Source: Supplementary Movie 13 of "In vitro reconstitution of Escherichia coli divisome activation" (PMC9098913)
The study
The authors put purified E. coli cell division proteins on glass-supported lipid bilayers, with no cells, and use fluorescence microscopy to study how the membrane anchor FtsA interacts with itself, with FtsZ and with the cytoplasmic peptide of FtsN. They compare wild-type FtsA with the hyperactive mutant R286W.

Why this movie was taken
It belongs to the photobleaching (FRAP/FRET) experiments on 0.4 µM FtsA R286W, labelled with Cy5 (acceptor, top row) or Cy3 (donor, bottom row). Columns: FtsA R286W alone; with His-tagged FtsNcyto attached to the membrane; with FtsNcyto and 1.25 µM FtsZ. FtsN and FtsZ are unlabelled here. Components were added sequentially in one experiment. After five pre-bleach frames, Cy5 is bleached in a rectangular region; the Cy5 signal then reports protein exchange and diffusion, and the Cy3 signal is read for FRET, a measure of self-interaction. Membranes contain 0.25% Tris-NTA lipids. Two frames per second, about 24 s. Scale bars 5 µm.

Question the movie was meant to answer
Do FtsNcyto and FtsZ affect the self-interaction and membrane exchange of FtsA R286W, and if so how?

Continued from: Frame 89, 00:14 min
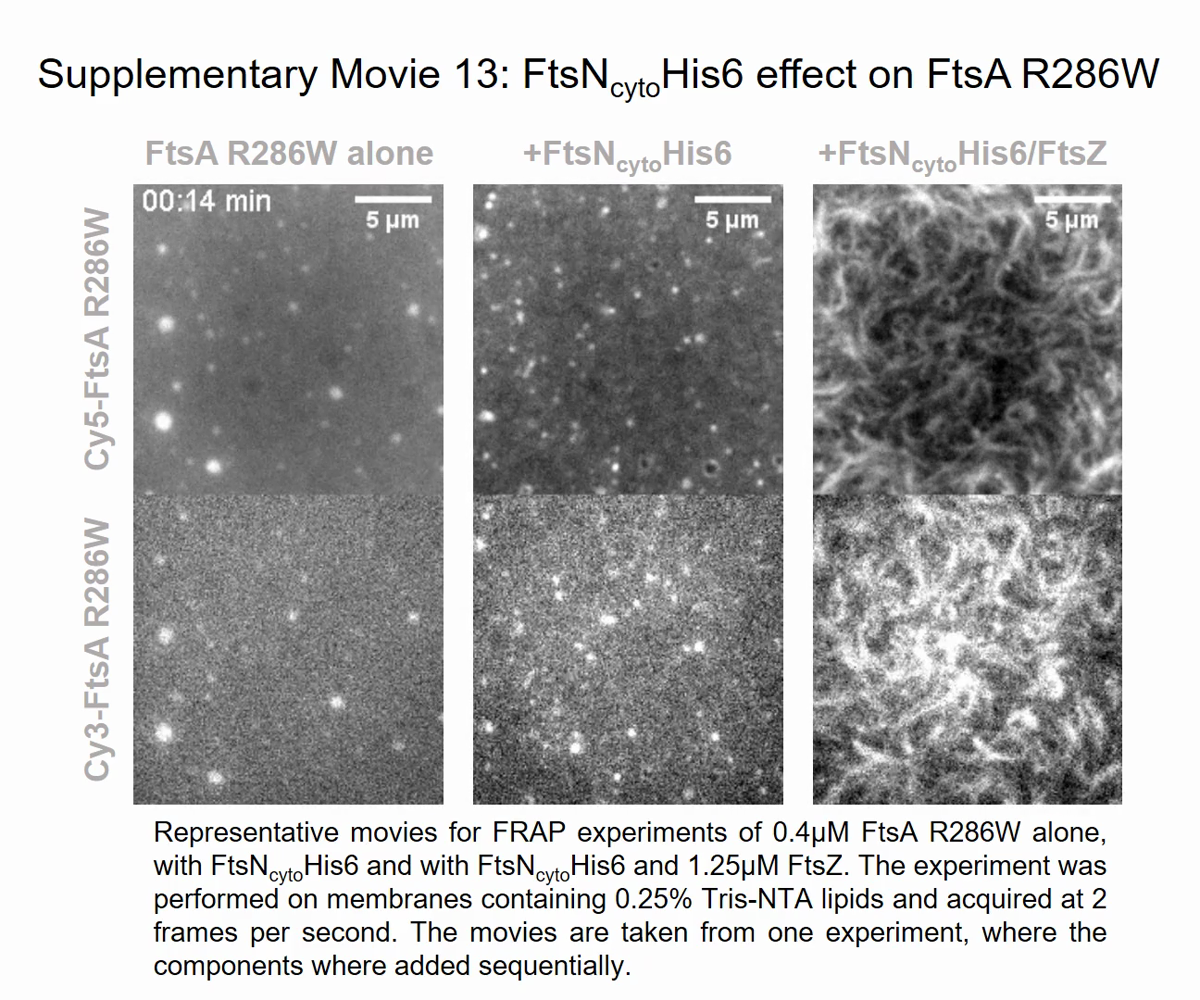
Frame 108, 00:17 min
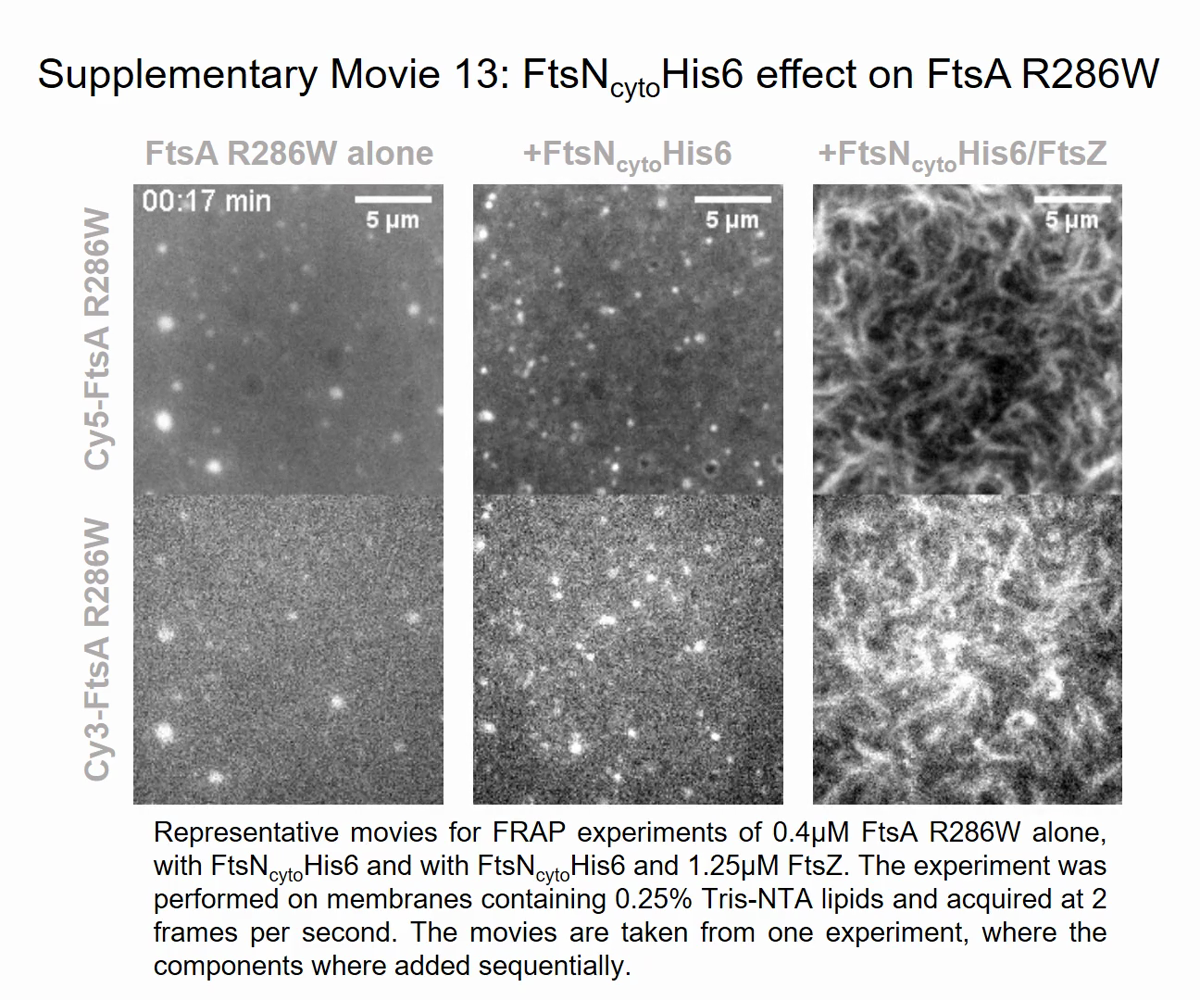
With FtsZ, FtsA R286W is still being replaced on a largely unchanged network. Cy5 bundles gain a little more signal throughout the patch but remain dimmer than those outside, and Cy3 eases along the bundles while staying brightest near the centre. Donor and acceptor signals have each gone rather more than halfway back, so fresh acceptors seem to restore FRET about as fast as FtsA is replaced. Cy5 contrast keeps shrinking by a similar proportion in each interval, which needs only one slowly exchanging FtsA population and gives no sign yet of a permanently held fraction. The small ring near the patch edge keeps its place and open centre while its FtsA is renewed.

FtsA alone and FtsA with FtsNcyto change only slightly in Cy5, as expected once most mobile FtsA has exchanged. With FtsNcyto, puncta in the patch have recovered about three quarters of their Cy5 and keep a strong Cy3 signal, so these aggregates admit new FtsA while probably retaining older donors. For FtsA alone, puncta inside and outside the patch slowly lose both dyes, as bleaching by the imaging light would do to poorly exchanging aggregates.

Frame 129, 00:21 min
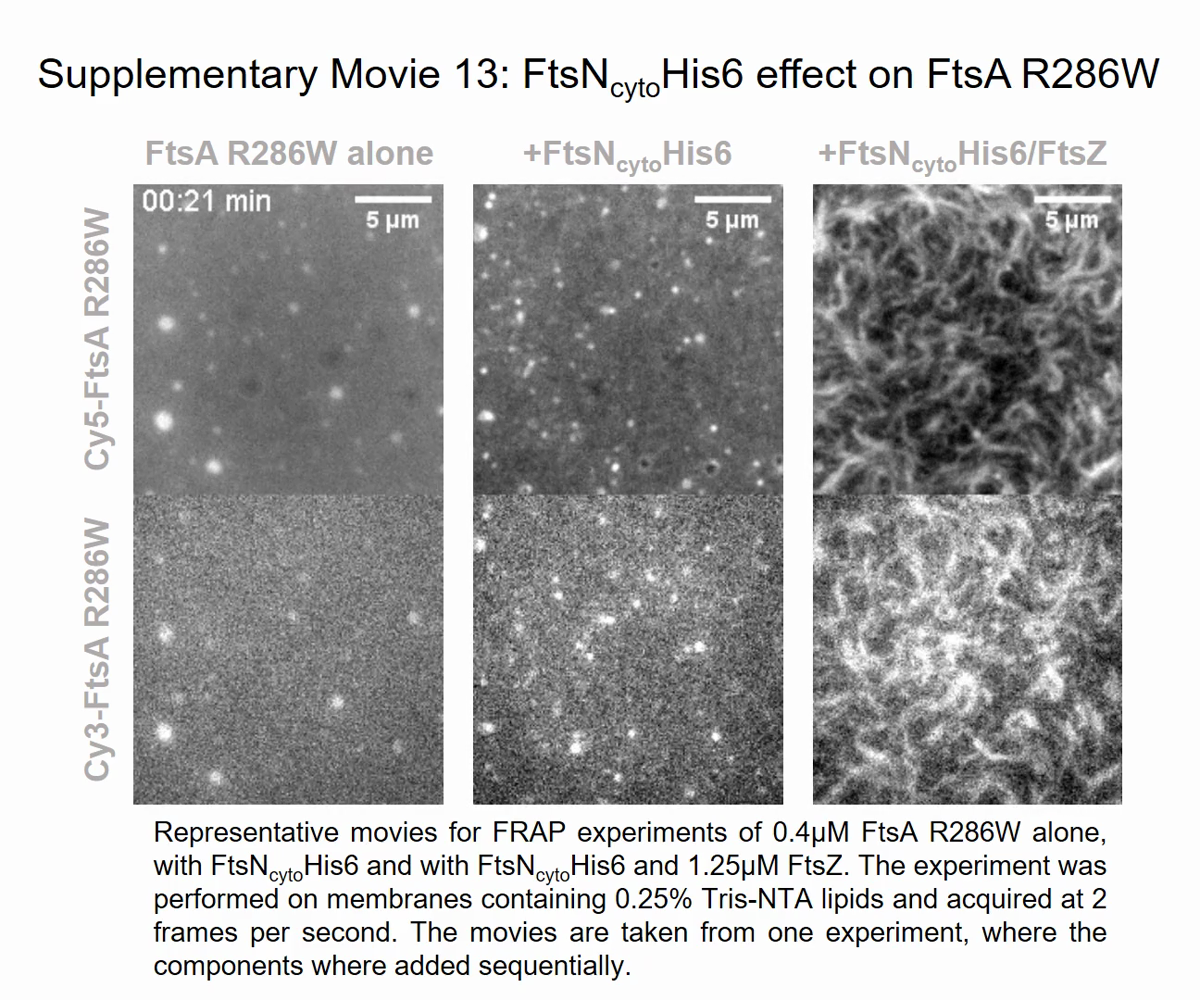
With FtsZ, FtsA R286W is still exchanging slowly on a network that holds its overall shape. Cy5 bundles inside the patch gain a little and remain dimmer than their neighbours outside, while Cy3 along the bundles falls modestly and stays highest near the centre. About two thirds of the Cy5 contrast and a similar share of the Cy3 rise are now gone, so much of the FtsA there has regained Cy5 partners. Individual bundles change slightly: the small ring near the patch edge keeps its place and open centre, but one side of its rim is faint, so it looks more like an arch. Treadmilling of the underlying FtsZ could cause such gradual change, but the unlabelled filaments do not show it.

FtsA alone and with FtsNcyto are almost unchanged in Cy5, so their mobile pools have largely equilibrated. With FtsNcyto, Cy3 dims a little further in the film while puncta keep nearly the same brightness above it. Puncta outside the patch also hold their Cy3, so Cy3 bleaching probably adds little to this late decline.

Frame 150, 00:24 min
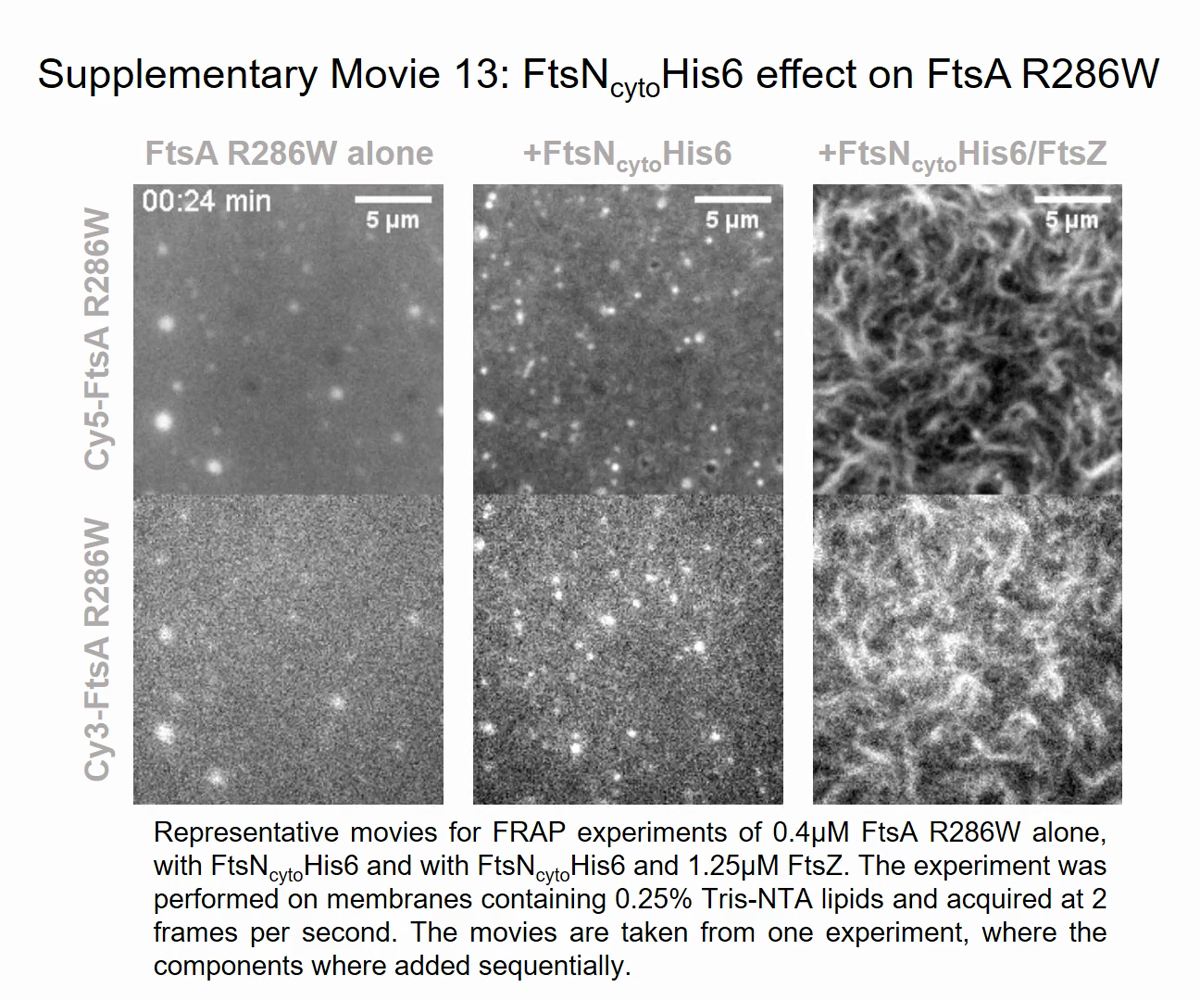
With FtsZ, FtsA R286W is still being replaced within a network that has kept most of its pre-bleach layout. Cy5 rises a little more along bundles inside the patch, where a curled bundle now stands out more clearly, while Cy3 eases and its central maximum becomes less pronounced. Fresh acceptors are therefore still joining donors at the centre, so the remaining FtsA is slow to exchange rather than wholly locked in place. Cy5 there is still below that of the bundles outside, and 24 seconds is too short to exclude a small immobile fraction.

FtsA alone and with FtsNcyto barely change in Cy5, since their mobile pools have largely equilibrated; a faint central dip remains in both. For FtsA alone, film Cy3 has also crept upward across the whole field, a drift already present before bleaching and therefore not a local FRET response.

Overall, the movie fits FtsNcyto drawing FtsA into closer contact with little lasting cost in exchange, and FtsZ filaments holding it longer: half of the contrast is lost in about 5 seconds without FtsZ and about 12 seconds with it. In cells, such retention could help keep FtsN-activated FtsA at the division site. Density differences and sequential addition mean that quantified FRET and recovery must confirm this.

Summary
FtsA anchors FtsZ filaments to the membrane and binds FtsN's cytoplasmic tail. Before bleaching (00:00), FtsA R286W forms an even layer with puncta, alone or with FtsNcyto. With FtsZ it joins curved bundles, following the unlabelled filaments. When Cy5 is destroyed (00:02), Cy3-FtsA brightens weakly for FtsA alone (about a quarter), more with FtsNcyto (about half) and most with FtsZ (at least doubling), so donors had been transferring energy to nearby acceptors.

Unbleached FtsA then replaces bleached FtsA. Alone, it fills the whole patch from the start, loses half of the Cy5 contrast in about 5 s, and leaves only a faint dip at 00:24. With FtsNcyto, filling is at most slightly slower at 00:04 and indistinguishable from 00:07 on. With FtsZ, half of the contrast takes about 12 s to disappear. Bundles regain Cy5 throughout the patch, where they lay before bleaching, suggesting that FtsA docks onto persisting filaments, and they are still filling at 00:24. Cy3 falls at matching rates as acceptors return. FtsA is therefore retained longer on FtsZ but, for the most part, still exchanges.

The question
Partly answered. The Cy3 rise at 00:02 supports more FtsA self-interaction with FtsNcyto, and closer packing still with FtsZ. This agrees with electron microscopy, where FtsN peptide drives R286W from arcs into double filaments [PMC7613929]. Slower exchange is clear only with FtsZ, in both Cy5 and Cy3; a lasting effect of FtsNcyto alone is not visible in this example. FtsZ was added on top of FtsNcyto, but in the paper's Supplementary Movie 12, 0.4 µM R286W on FtsZ without FtsNcyto also recovers slowly, losing half of its contrast in about 8 s with a smaller donor rise. FtsZ probably accounts for much of the slowing, and FtsNcyto may add to it.

Limits remain. Higher membrane density could also raise FRET, and Cy3 saturates with FtsZ. Displayed brightness shifts outside the patches too: Cy5 outside jumps up at the bleach with FtsZ, dips for some seconds with FtsNcyto, and drops lastingly for FtsA alone. Recovery mixes exchange with solution and lateral diffusion. This is one sequential experiment, so quantified replicates on raw data are needed.

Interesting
1. With FtsNcyto, puncta inside the patch regain over half of their Cy5 by 00:11 and about four fifths by 00:24, yet most keep Cy3 above pre-bleach levels. New FtsA may add to their surface while old donors stay inside. With FtsA alone, puncta inside and outside the patch instead lose both dyes slowly. Moderate confidence; test with single-punctum FRAP and two-step labelling.

2. Cy3 falls in step with Cy5 recovery in all three layers. With FtsZ, about a third of each change remains at 00:24, so the lingering Cy3 excess needs no special explanation: newcomers seem to pair with older FtsA about as fast as they arrive. Moderate confidence, limited by saturation; test with donor lifetime imaging and donor-only controls.

3. A small ring of FtsA at the patch edge is visible before bleaching, keeps its place and open centre as its Cy5 returns, and fades along one side of its rim by 00:21. FtsZ bundles thus seem to hold their shape for longer than their FtsA stays. In a similar reconstitution FtsZ subunits themselves turn over with a half-time near 8 s [PMC6917738], so both components may be renewed within a stable outline. High confidence in the persistence, low in its cause; test by imaging labelled FtsZ, with and without a GTPase-deficient mutant.

